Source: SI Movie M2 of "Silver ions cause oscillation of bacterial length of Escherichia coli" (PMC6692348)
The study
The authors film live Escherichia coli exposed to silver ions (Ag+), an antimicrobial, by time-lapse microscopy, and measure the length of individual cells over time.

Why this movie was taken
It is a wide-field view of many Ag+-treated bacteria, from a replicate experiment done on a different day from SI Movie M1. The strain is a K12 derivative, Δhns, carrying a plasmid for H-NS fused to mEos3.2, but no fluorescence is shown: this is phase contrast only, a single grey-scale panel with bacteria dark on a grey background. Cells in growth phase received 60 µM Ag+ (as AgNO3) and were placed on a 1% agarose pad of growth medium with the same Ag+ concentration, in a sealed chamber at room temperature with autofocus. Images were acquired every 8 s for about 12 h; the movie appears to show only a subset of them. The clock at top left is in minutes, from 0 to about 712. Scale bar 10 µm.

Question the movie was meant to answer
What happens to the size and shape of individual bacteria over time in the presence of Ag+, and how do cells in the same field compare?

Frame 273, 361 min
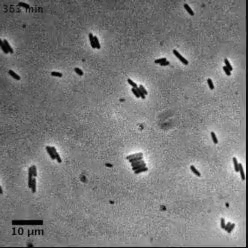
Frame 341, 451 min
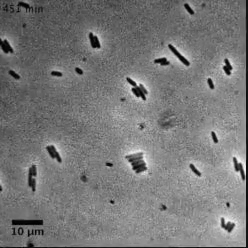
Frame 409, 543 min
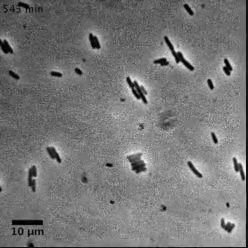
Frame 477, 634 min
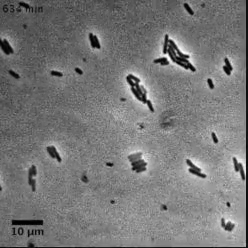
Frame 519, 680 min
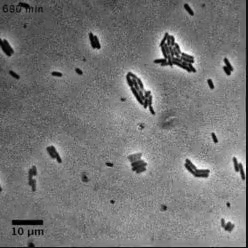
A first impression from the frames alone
About four of roughly 40 cells resume growth after 5–7.5 h of arrest in 60 µM Ag+ and found dividing lineages. Seen: these rods keep constant length for hours. The upper one then lengthens from about 300 min and the other three by about 450 min. All leave multiplying groups, while most neighbours stay arrested to the end. The background leads one to expect size change in arrested cells, not recovery in a minority under continued silver. Inference: recovery could come from induced efflux or sequestration, a low initial silver load, or falling free Ag+ (binding by medium thiols or chloride, or uptake by dead cells). Four independent resistance mutations among about 40 cells seem unlikely. The strain lacks chromosomal hns and relies on a plasmid, so variable plasmid dose is a specific possible source of cell-to-cell difference.

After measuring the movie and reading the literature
A few silver-treated bacteria restart growth after hours
In one field of about 40 bacteria kept under silver, four stayed still for roughly 5 to 8.5 hours and then grew and founded new groups while most neighbours did not, and the authors already report and picture this behaviour.

What causes recovery cannot be tested here: there is no silver measurement, reporter, fluorescence or test of the progeny. What can be said is that silver stops most bacteria in this field, but 4 of about 40 stay still for hours, then elongate and found growing groups. A fifth, cut by the left edge, probably begins very late.

The upper rod kept 5.54 um (sd 0.06) and passed a sustained 5% increase at 305 min and 10% at 337 min. The isolated lower-right rod, 3.93 um at baseline, did so at 384 and 409 min. In the central cluster the middle rod's tip advanced from 431 min and a left rod's from 509 min. The two outlying groups then doubled in area about every 105-112 min. A further central rod merely slid outward, both tips moving the same way. Onsets therefore spread over about 200 min, later than the first reader stated for one rod. Six isolated rods showed no sustained growth, although one lengthened transiently. Five other clusters were flat or lost area; three gained 11-13% in dark area but no cells. Drift is negligible and divisions are visible, so artefact is excluded.

The other silver field, M1, shows no regrowth (0 of the 31 cells the paper counts). That is not significantly different from 4 of 40 (p about 0.09), so it neither repeats nor contradicts the result. Untreated cells in M3 multiply from the start.

The paper already reports this. It counts 7% of 99 bacteria as growing and dividing, shows this very upper rod in Fig. 2C and Movie M10, and reads it as passage from a suppressed to an active state. It names intrinsic sensitivity, local silver and adaptation as possible causes, and its model grows when damage is removed faster. Figs 1, 3 and S1 do not plot regrowing silver-treated cells. Bulk work on a related strain finds that silver delays growth because survivors regrow at a normal rate.

Cell-to-cell differences in damage or silver handling are the likeliest cause (inference, about 60%). Loss of free silver from the sealed LB pad is a serious rival (about 30%): all onsets are late, which fits it. Growing groups are not significantly clustered, but only three groups were available. Plasmid dose remains an untested idea, and several new mutations within hours are implausible. The only addition is onset times for cells the paper did not plot. Interest is low.

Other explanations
1) Free silver falls in the pad (LB thiols/chloride, uptake by cells), releasing whichever cells are viable. For: LB medium, sealed chamber; all four or five onsets are late; PMC7040691 models such depletion for nanoparticles. Against, weakly: 0 of 31 in M1 regrow, but that field differs by chance at p about 0.09 and could have another effective dose. About 30%; may act jointly.
2) Local silver gradient. The three growing groups average 29 um apart, permutation p=0.13 with n=3: underpowered, neither shown nor excluded. About 5%.
3) Variable H-NS plasmid dose in the delta-hns strain: no fluorescence shown, untested. About 3%.
4) New resistance mutations in four cells within hours: implausible (established knowledge, not tested). About 1%.
5) Focus, drift or illumination artefact: excluded, since division and new cell bodies are visible.

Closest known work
PMC6692348 (opened, source): same cell, same phenomenon and a fraction; no onset distribution, no tested mechanism. PMC13340094 (opened): AgNO3 delays E. coli BW25113 (the Keio parent, established knowledge, so a close background) by transient killing and normal-rate regrowth of survivors; bulk, defined medium, not single-cell. PMC7040691 (opened): uptake of silver nanoparticles by inactivated cells ends the apparent lag; bulk and model, not ions. PMC6298785 (opened): non-growing E. coli retain LL37 and spare growing cells; single-cell, other agent. PMC8858994 (search abstract only): heterogeneous delayed regrowth after stationary phase. Left as new: only per-cell onset times for three or four unplotted cells.

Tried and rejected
A 4-sd onset threshold fired transiently on two non-growing control rods; replaced by sustained-percentage and tip-displacement thresholds. The left-edge tip crosses +0.15 um at 319 min and does not reach +0.3 um until 601 min, so only the later value is used. Upper-rod lengths late in the series are affected by division and the box edge, and windowed doubling times (215-763 min) were discarded. Whole-field dark area rises from 273 to about 336 um2 before growth because brightness and contrast drift, so group areas were used. Spatial clustering not significant. Fading of the right-hand central neighbour (0.54 to 0.81 of background) was sampled at a fixed point and may include displacement; not used as evidence of sequestration. Upper-left central rod rejected as a grower.

